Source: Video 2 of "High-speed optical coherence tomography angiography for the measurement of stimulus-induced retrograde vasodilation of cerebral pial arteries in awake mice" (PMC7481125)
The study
The authors use high-speed, label-free optical coherence tomography (OCT) angiography through a chronic cranial window over the right barrel cortex of awake, head-fixed male C57BL/6N mice, to measure pial artery diameter around a brief whisker stimulus.

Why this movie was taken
It is a check of the imaging method, in a mouse that was at rest. (a) Still CCD camera image of the cranial window; the red line marks the scanned location (scale bar 500 µm). (b) OCT intensity cross-sections (B-scans; x across, z depth) acquired continuously at that line. (c) Cross-sectional angiograms computed from (b): brightness reports speckle decorrelation, i.e. how much the OCT signal changes between neighbouring B-scans. Scale bars in (b) and (c) 200 µm. The printed clock runs from 0.00 to 8.94 s over 150 frames, about 0.06 s per frame; the paper gives an inter-B-scan interval of 1.66 ms. No stimulus is mentioned for this movie.

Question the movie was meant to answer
Where in the cross-section does the signal change between successive scans, and how much motion artifact is there?

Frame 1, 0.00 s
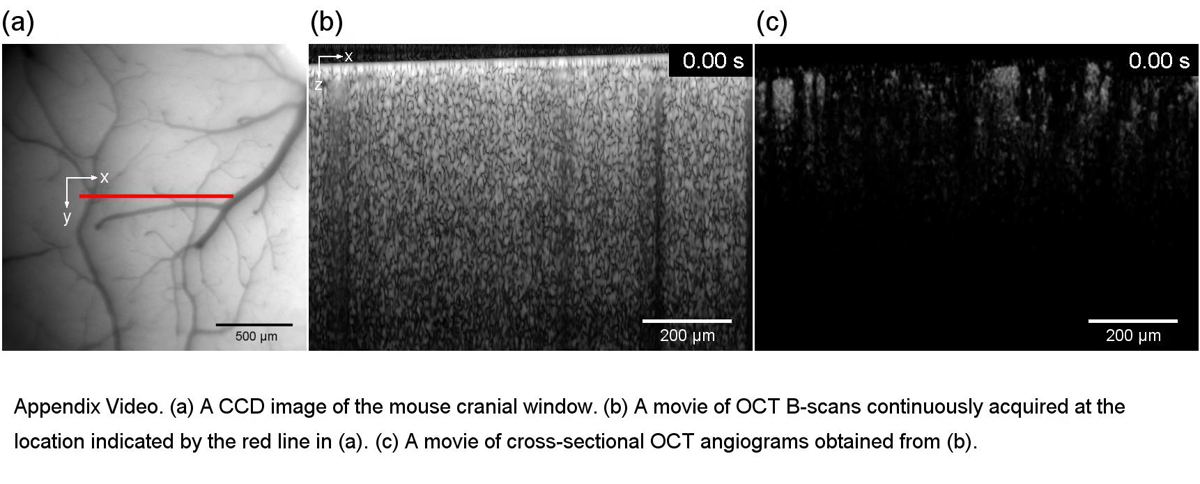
In the pial network on the barrel cortex, arteries run along the surface, branch and send arterioles down into the tissue, and veins carry the blood back. Smooth muscle in the arterial walls sets their diameter and so the cortical supply; after whisker stimulation, active neurons and astrocytes are known to trigger its relaxation. No stimulus is mentioned here, so this movie asks whether blood flow can be separated from brain movement in a resting, awake mouse.

Red cells supply the contrast: as they tumble and pass through the beam they reshuffle the speckle within 1.66 ms, whereas still tissue keeps its pattern. Blood is already moving in several superficial vessels, seen as patches of strong decorrelation near the left end of the roughly 1 mm line, past its middle and further right. The authors' labelled copy of this scan places them in the subarachnoid space, just below a bright arachnoid band; pia and cortex begin roughly 0.08 mm down. The leftmost fits the vessel crossing that end of the line in the camera image. Darker columns in the intensity scan lie beneath these patches, as expected where blood scatters and absorbs light. The faint streaks below are probably multiply scattered light, so they exaggerate vessel depth. The tissue below and between the vessels is mostly dark, suggesting little bulk motion at this instant; scattered specks could be capillaries or noise. One frame cannot distinguish arteries from veins.

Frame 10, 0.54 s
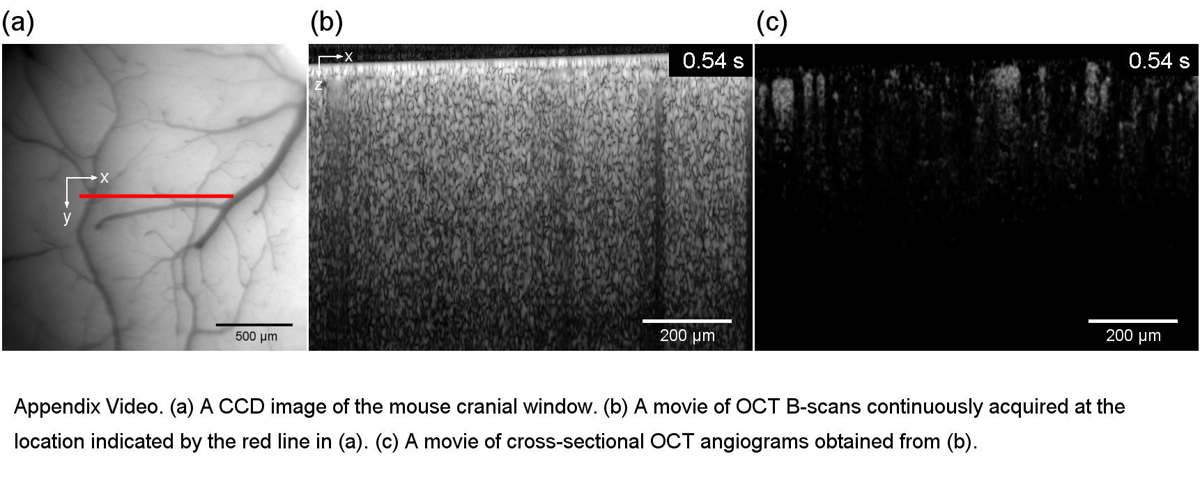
Blood keeps flowing through the same superficial vessels for this half second, with no visible change in their calibre. The strong decorrelation patches near the left end, past the middle and further right hold their place and width, while only their fine grain flickers, as expected when new red cells keep replacing those in the beam. Single frames scatter by about 2 µm in width, so a dilation of a few percent would be lost in the speckle.

An awake mouse's heart typically beats about ten times a second, so roughly five pulses probably passed. No cross-section-wide flash appears and the arachnoid surface stays level, so neither pulse nor breathing produced a large movement between successive scans. Tissue decorrelation does waver by several percent from frame to frame, which leaves room for a small pulsation. Several narrow columns, and a small step-like feature deeper toward the right, recur in place. That weakens the noise explanation for these spots and favours small vessels, or scattering tails beneath them.

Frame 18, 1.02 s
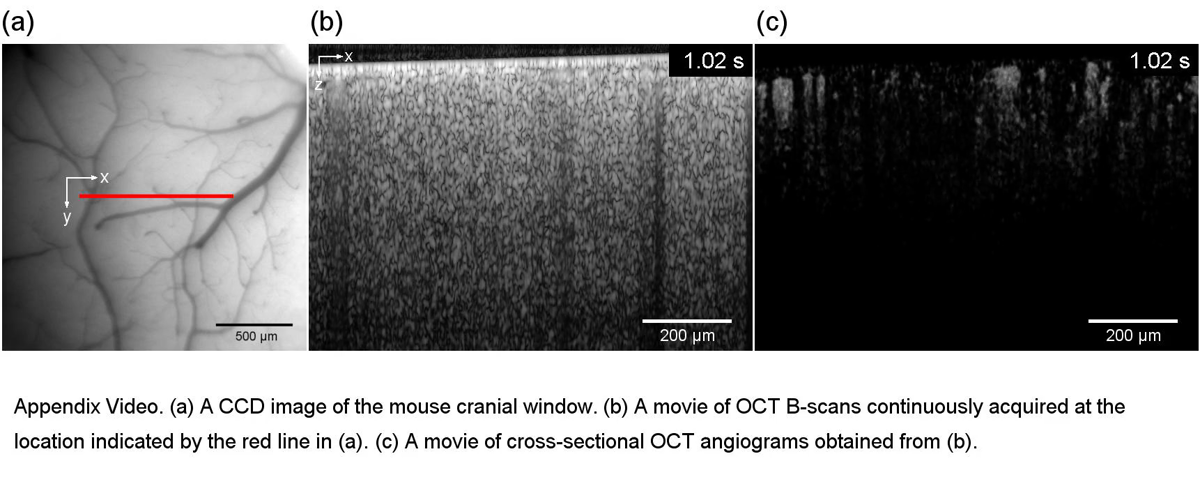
Blood keeps flowing across this strip of cortex for another half second. The same superficial vessels decorrelate the signal in every scan, with no widening or narrowing beyond the flicker, and the parenchyma never lights up across the whole section. The brain therefore still moves too little between scans to mask flow.

The right-hand patch keeps two cores, one near the surface and one slightly deeper and to its side, while their grain changes. Since random speckle would not rebuild that pattern, they are probably two small neighbouring vessels, or a branch bending through the scan plane. The tail fading beneath the mid-line vessel patch fits scattered light better than a deep lumen.

Steady calibre here says little about slow tone changes. In awake mice, pial arteries are known to oscillate at roughly 0.1 Hz, so half a second covers only about a twentieth of a cycle, and the whole recording about one.

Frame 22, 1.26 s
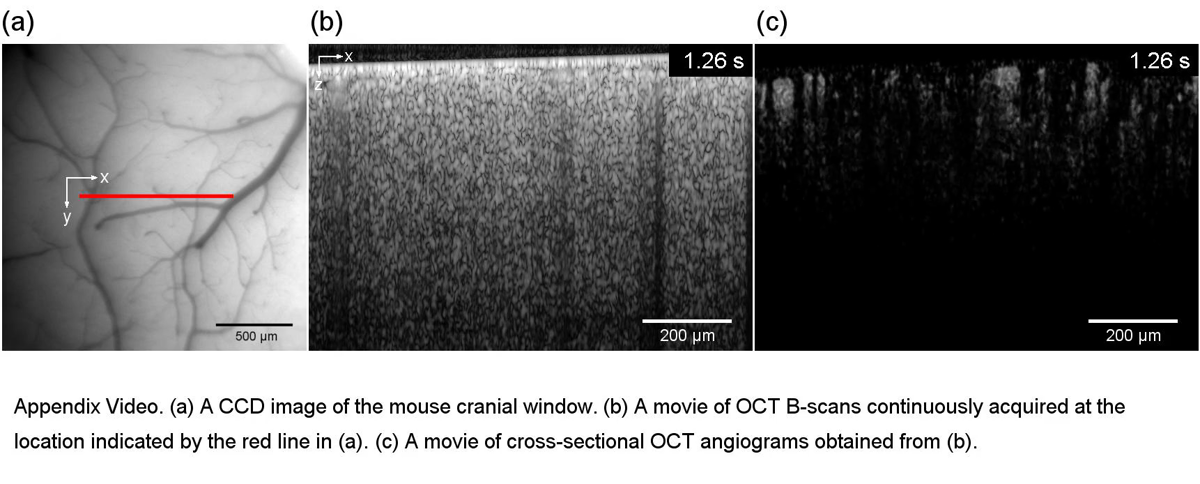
Blood keeps passing through the larger surface vessels over this quarter second, roughly two or three heartbeats at the usual awake rate. The mid-line vessel and the paired right-hand cores keep their edges while their grain turns over, so no vessel visibly changes calibre.

The parenchyma is slightly less quiet at the end: faint decorrelation is a little denser between the left and mid-line vessels. The rise is close to the usual flicker, and the arachnoid surface has not shifted. If real, it is probably a sub-resolution tissue displacement, perhaps from pulse or breathing, since capillary flow would hardly increase across such a width at once. It leaves the vessels easily distinguishable.

Beside the right-hand pair, the small step now connects more clearly to an oblique streak rising toward the surface. Its slant argues against a purely vertical scattering tail and suggests a small vessel, where red cells passing in irregular numbers could make the signal intermittent.

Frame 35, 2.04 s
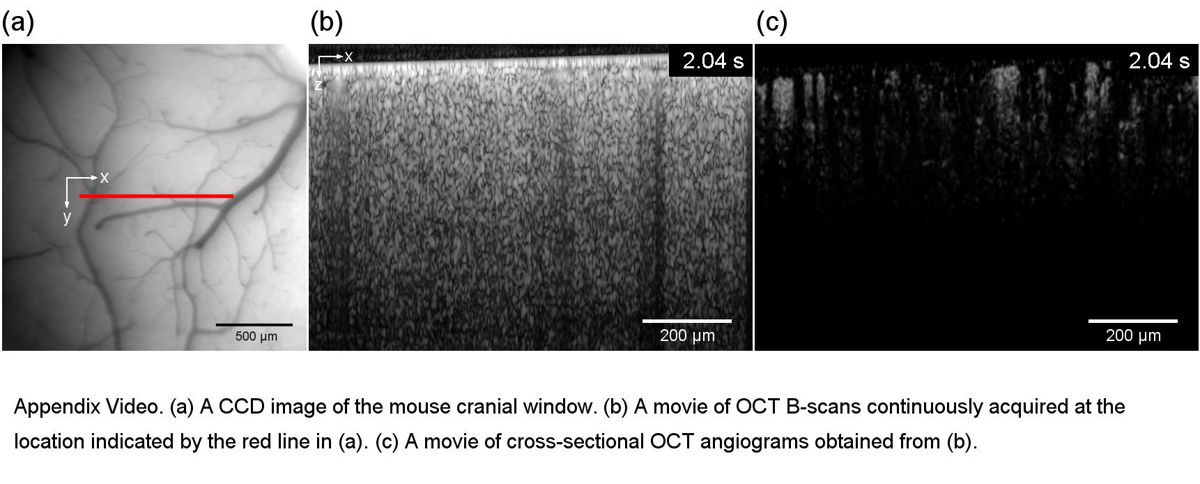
Blood keeps passing through the resting cortex's surface vessels for another 0.78 s, probably about eight heartbeats. The mid-line vessel and the right-hand pair hold their edges while their speckle renews, so no vessel visibly changes calibre.

Faint decorrelation in the tissue averages about 6% above its level of the previous second, strongest from about 1.7 s, and also alternates between slightly brighter and slightly darker frames. Over the first two seconds this alternation repeats roughly every 0.15 s, too regularly for random noise, at about ±5%. A heartbeat near 10 per second, sampled once every 0.06 s, would produce this rhythm, so the tissue is probably pulsing slightly. The effect is far too weak to obscure the vessels.

The small step beside the right-hand pair is now seen repeatedly, with a short ledge joined to the streak rising toward the surface. That persistence supports a small vessel, perhaps a branch bending through the scan plane. The narrow dark column in the intensity scan lies beneath the deeper of the paired cores, about 20 µm aside from the step, so shadow explains little of the step's edge.

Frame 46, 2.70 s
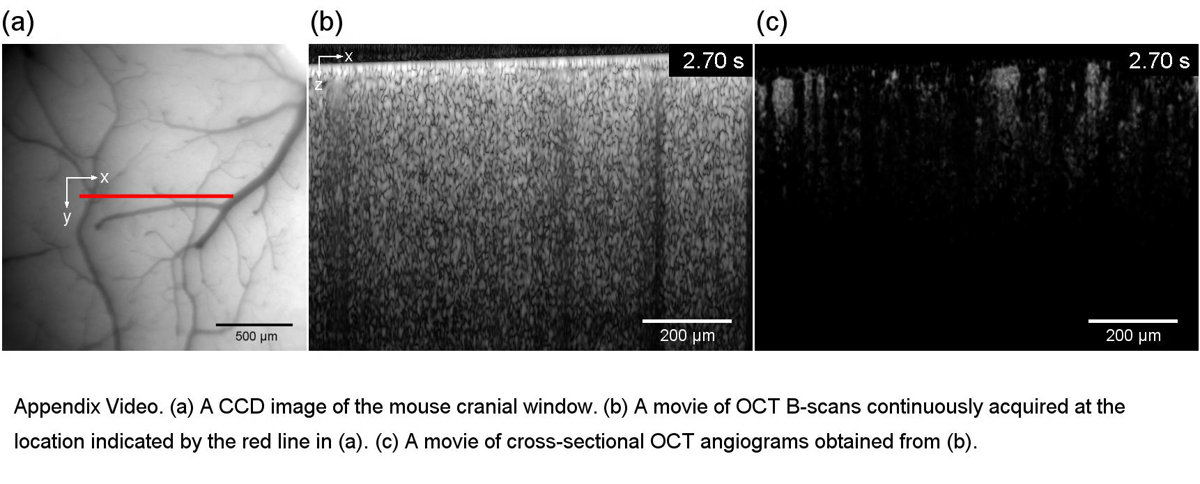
Blood keeps moving through the same superficial vessels for another 0.66 s, probably six or seven heartbeats, with no visible change in calibre or any broad flash of parenchymal decorrelation. The mid-line vessel and right-hand pair only renew their grain. The slight excess of tissue decorrelation settles back to average, while its ±5% alternation carries on.

That alternation belongs to the tissue and not to the vessel cores. Fast red cells may fully reshuffle the speckle within 1.66 ms, so a systolic surge in speed could pass without brightening a large vessel, whereas slower capillary flow, or tissue nudged by each pulse, leaves room for the signal to rise. The movie therefore supports continuing flow and stable vessel edges, not steady flow speed.

A narrow column between the mid-line vessel and the pair also recurs in place, probably a small surface vessel with a scattering tail, or a penetrating vessel; this section cannot separate them. Decorrelation fades at roughly 300 µm, although deeper cortex is known to be densely perfused. That darkness probably reflects weakening signal, or thresholding, rather than absent flow.

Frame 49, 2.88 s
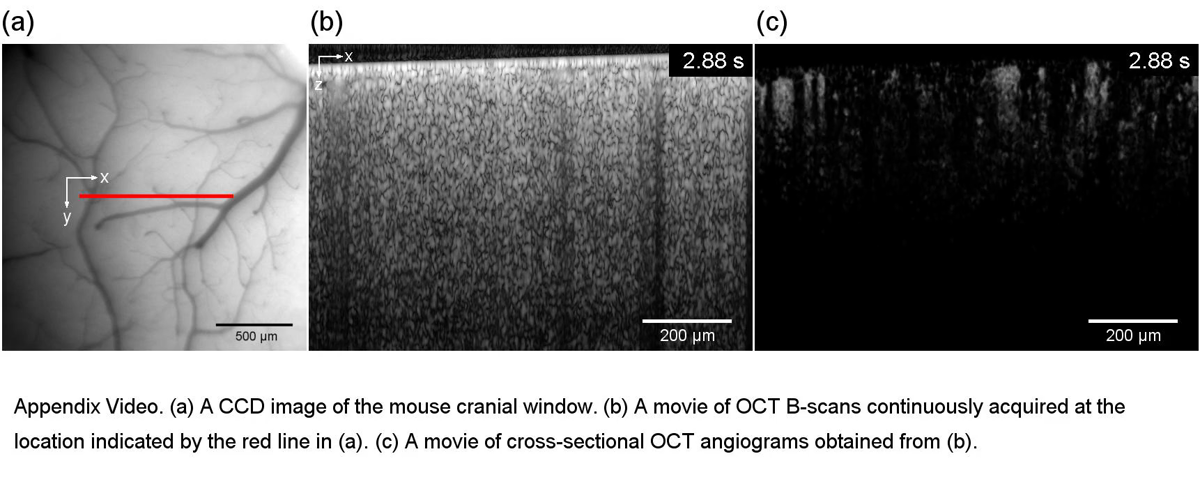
Blood keeps passing through the same surface vessels over this 0.18 s, probably about two heartbeats, and neither their calibre nor the arachnoid surface visibly changes. The mid-line vessel, its narrow neighbour and the right-hand pair hold their edges while the parenchyma stays mostly dark, so brain position shows no resolvable shift.

A compact spot roughly 0.14 mm below the arachnoid surface, and so probably within the cortex, decorrelates repeatedly in the same place just left of the mid-line vessel, though its strength varies. It lies outside that vessel's main tail, so a small vessel seen end-on is likelier than stray scattering. Capillary red cells are known to pass singly with plasma gaps between them, which could make such a spot intermittent, but speckle chance could do the same.

Beside the right-hand pair, the ledge persists while the oblique streak above it has weakened. I treated them as one bending branch too readily: they may be separate, or simply sampled unevenly.

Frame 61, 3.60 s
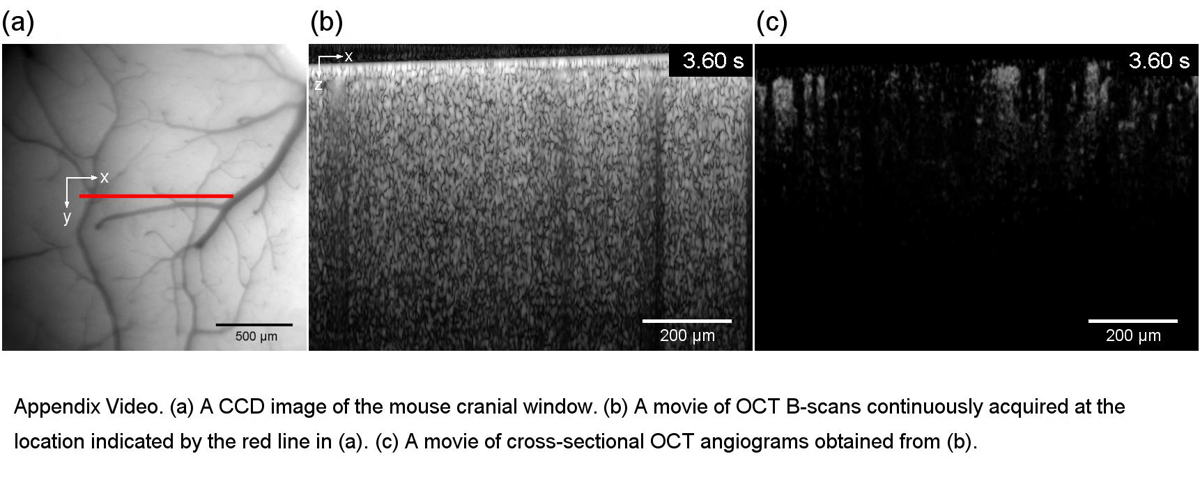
Blood keeps passing through the same surface vessels over these 0.72 s, probably about seven heartbeats, and the cortex stays still enough for them to remain separable from the dark parenchyma. The mid-line vessel and right-hand pair keep their edges. By 3.6 s, about a third of a 0.1 Hz vasomotor cycle would have passed, so a large slow swing in arterial tone might have begun to show. Its absence is weak evidence, because a few percent change is hidden in the grain and some of these vessels may be veins, which change calibre little.

The ledge beside the pair recurs and ends as a compact horizontal bar about 35 µm wide, while the streaks above and below it wax and wane. Scattering tails run vertically, so a horizontal shape favours a small vessel running briefly within the scan plane. The deep spot left of the mid-line vessel also keeps returning in place, which weakens speckle chance as its explanation.

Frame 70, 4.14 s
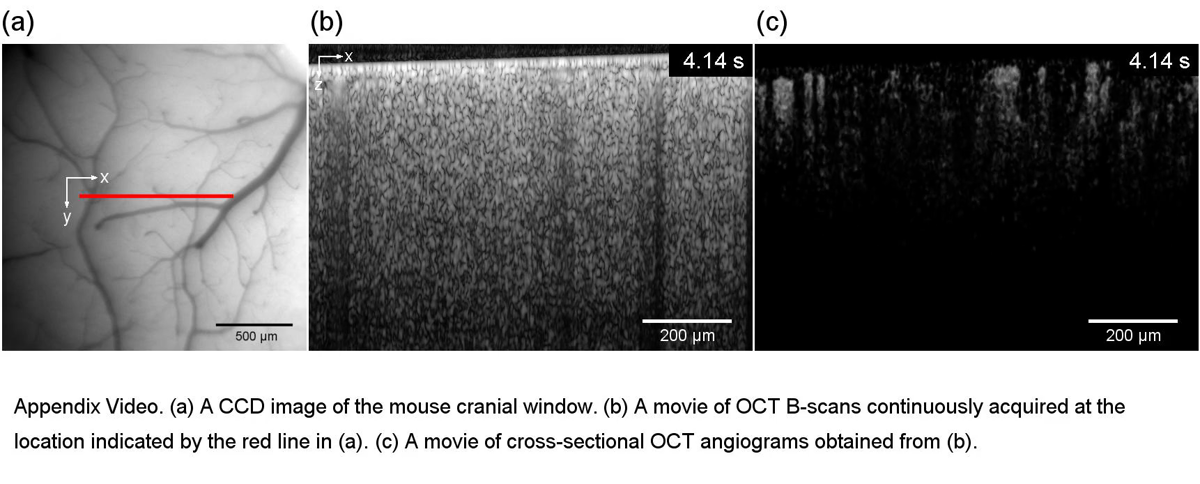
Blood keeps moving through the same surface vessels over these 0.54 s, probably about five heartbeats, with no resolvable change in calibre.

Beside the broad left-end vessel, two narrow columns keep their places about 30 µm apart, with a dark gap between them. Quiet parenchyma rules out only movement large enough to decorrelate the signal between successive scans. Slower drift is excluded separately, because the tissue's own speckle has stayed within about 0.3 µm of its starting position in depth and sideways. This matters because drift along a slanting or branching vessel could mimic a diameter change, although movement across the scan line would be harder to detect.

Beside the right-hand pair, the ledge persists, and a vertical leg beneath it is clearer by 4.08–4.14 s. Because that leg begins at the ledge, about 0.15 mm down, it is probably the ledge's scattering tail, which supports a small vessel at that depth.

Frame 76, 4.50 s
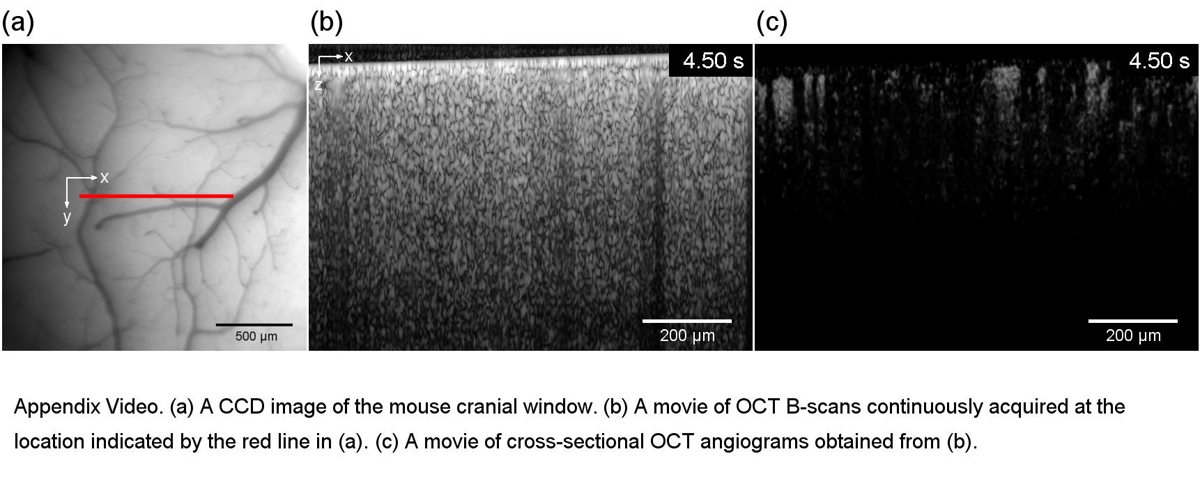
Blood keeps passing through the same surface vessels over these 0.36 s, probably three or four heartbeats. The mid-line vessel, its narrow neighbour and the right-hand pair renew their grain within unchanged edges, so no vessel visibly changes calibre, and the parenchyma stays dark enough to exclude large movement between scans.

At one shown frame per 0.06 s, a heart rate near 10 Hz is sampled less than twice per beat and would fold into a slower but still regular rhythm of about 6.6 Hz. The faint tissue alternation keeps that rhythm, whereas the vessel cores do not, so the shown frames register the probable pulse only in the tissue. A true rate near 6.6 beats per second would look the same; the 1.66 ms scans could tell them apart.

The deep spot left of the mid-line vessel brightens at 4.20 and 4.44 s and is weak at 4.38 and 4.50 s, while staying in place. The ledge beside the pair is likewise sharper at 4.44–4.50 s. Fixed position with variable strength fits small vessels carrying uneven numbers of red cells, although speckle alone could vary the strength this much.

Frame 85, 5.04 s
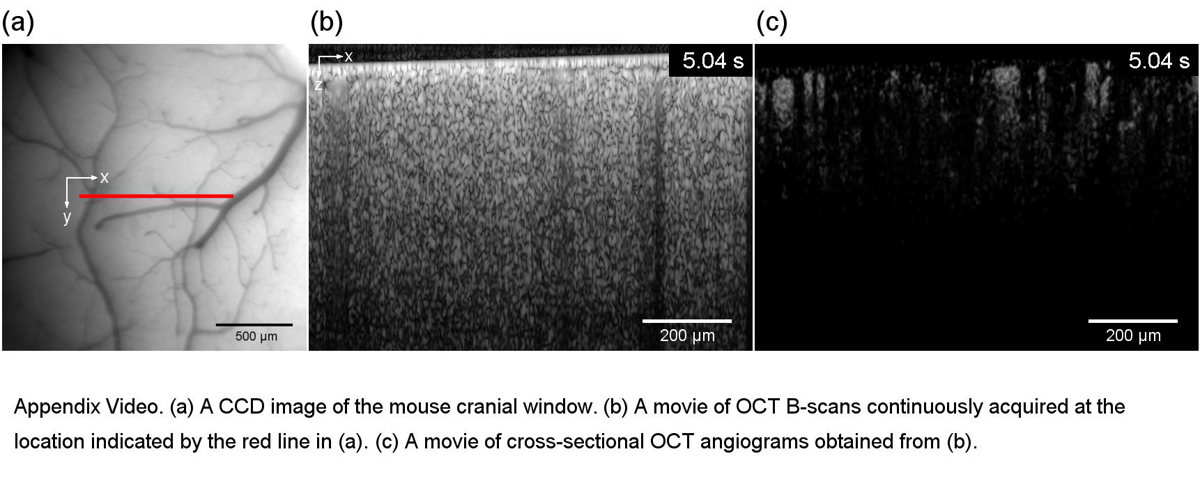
Blood keeps passing through the same surface vessels over this half second, and their edges and the arachnoid surface hold still. By 5.04 s about half of a 0.1 Hz vasomotor cycle would have passed, enough for a large swing in diameter to show if any of these vessels is an artery. The mid-line vessel is roughly 57 µm across. Its width scatters by about 2 µm between single frames, but averaged over each second it has stayed between about 56 and 58 µm, so a sustained swing of 5% or more would probably have been noticed in that vessel.

Beside the right-hand pair, the ledge loses its outline at 4.80 s and has it back in the same place by 4.86 s, while its neighbours hold. A mural cell could hardly close and reopen a vessel that fast, and brain movement should have affected the neighbouring vessels too. Uneven red-cell passage, or speckle, therefore remains the likelier explanation.

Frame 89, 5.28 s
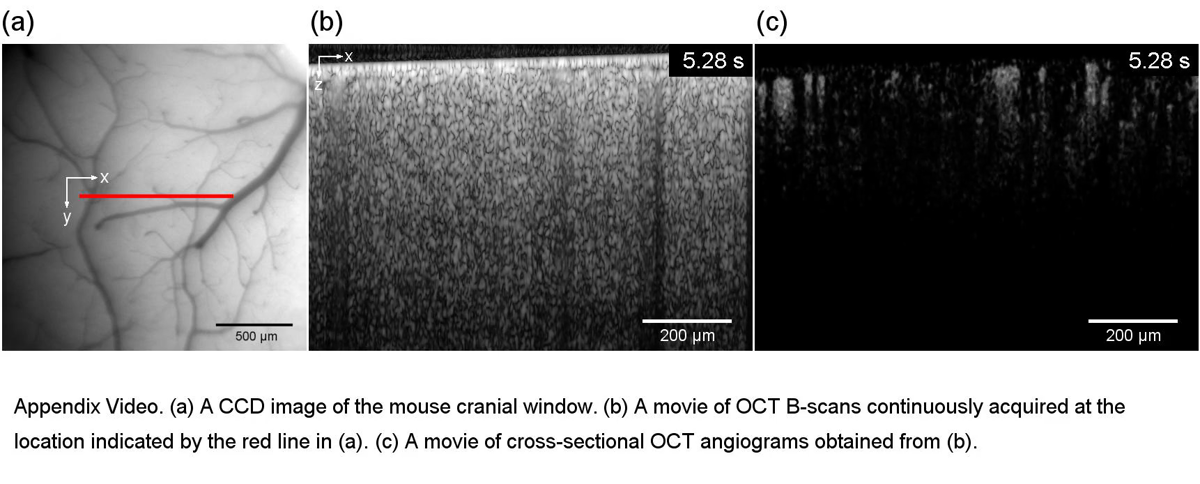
Blood keeps passing through the same surface vessels over this quarter second. The mid-line vessel, its narrow neighbour and the right-hand pair hold their edges, so no vessel visibly changes calibre.

The faint decorrelation between and beneath the vessels falls, averaging about 10% below its usual level over 5.10–5.28 s, while the vessel cores stay about as strong and the brightness of the intensity scan does not drop. Slightly smaller tissue displacement between scans is one explanation. Slower capillary flow is another: the large vessels' signal may be saturated, so their steadiness does not rule out a change in flow speed. The steady edges meanwhile suggest that these background variations do not visibly alter apparent vessel width, which matters for measuring diameter.

A second faint spot, roughly 0.13 mm left of the mid-line vessel and at similar depth to the first, returns in place through 5.22 s and then weakens. It is probably another small vessel, although speckle could contribute.

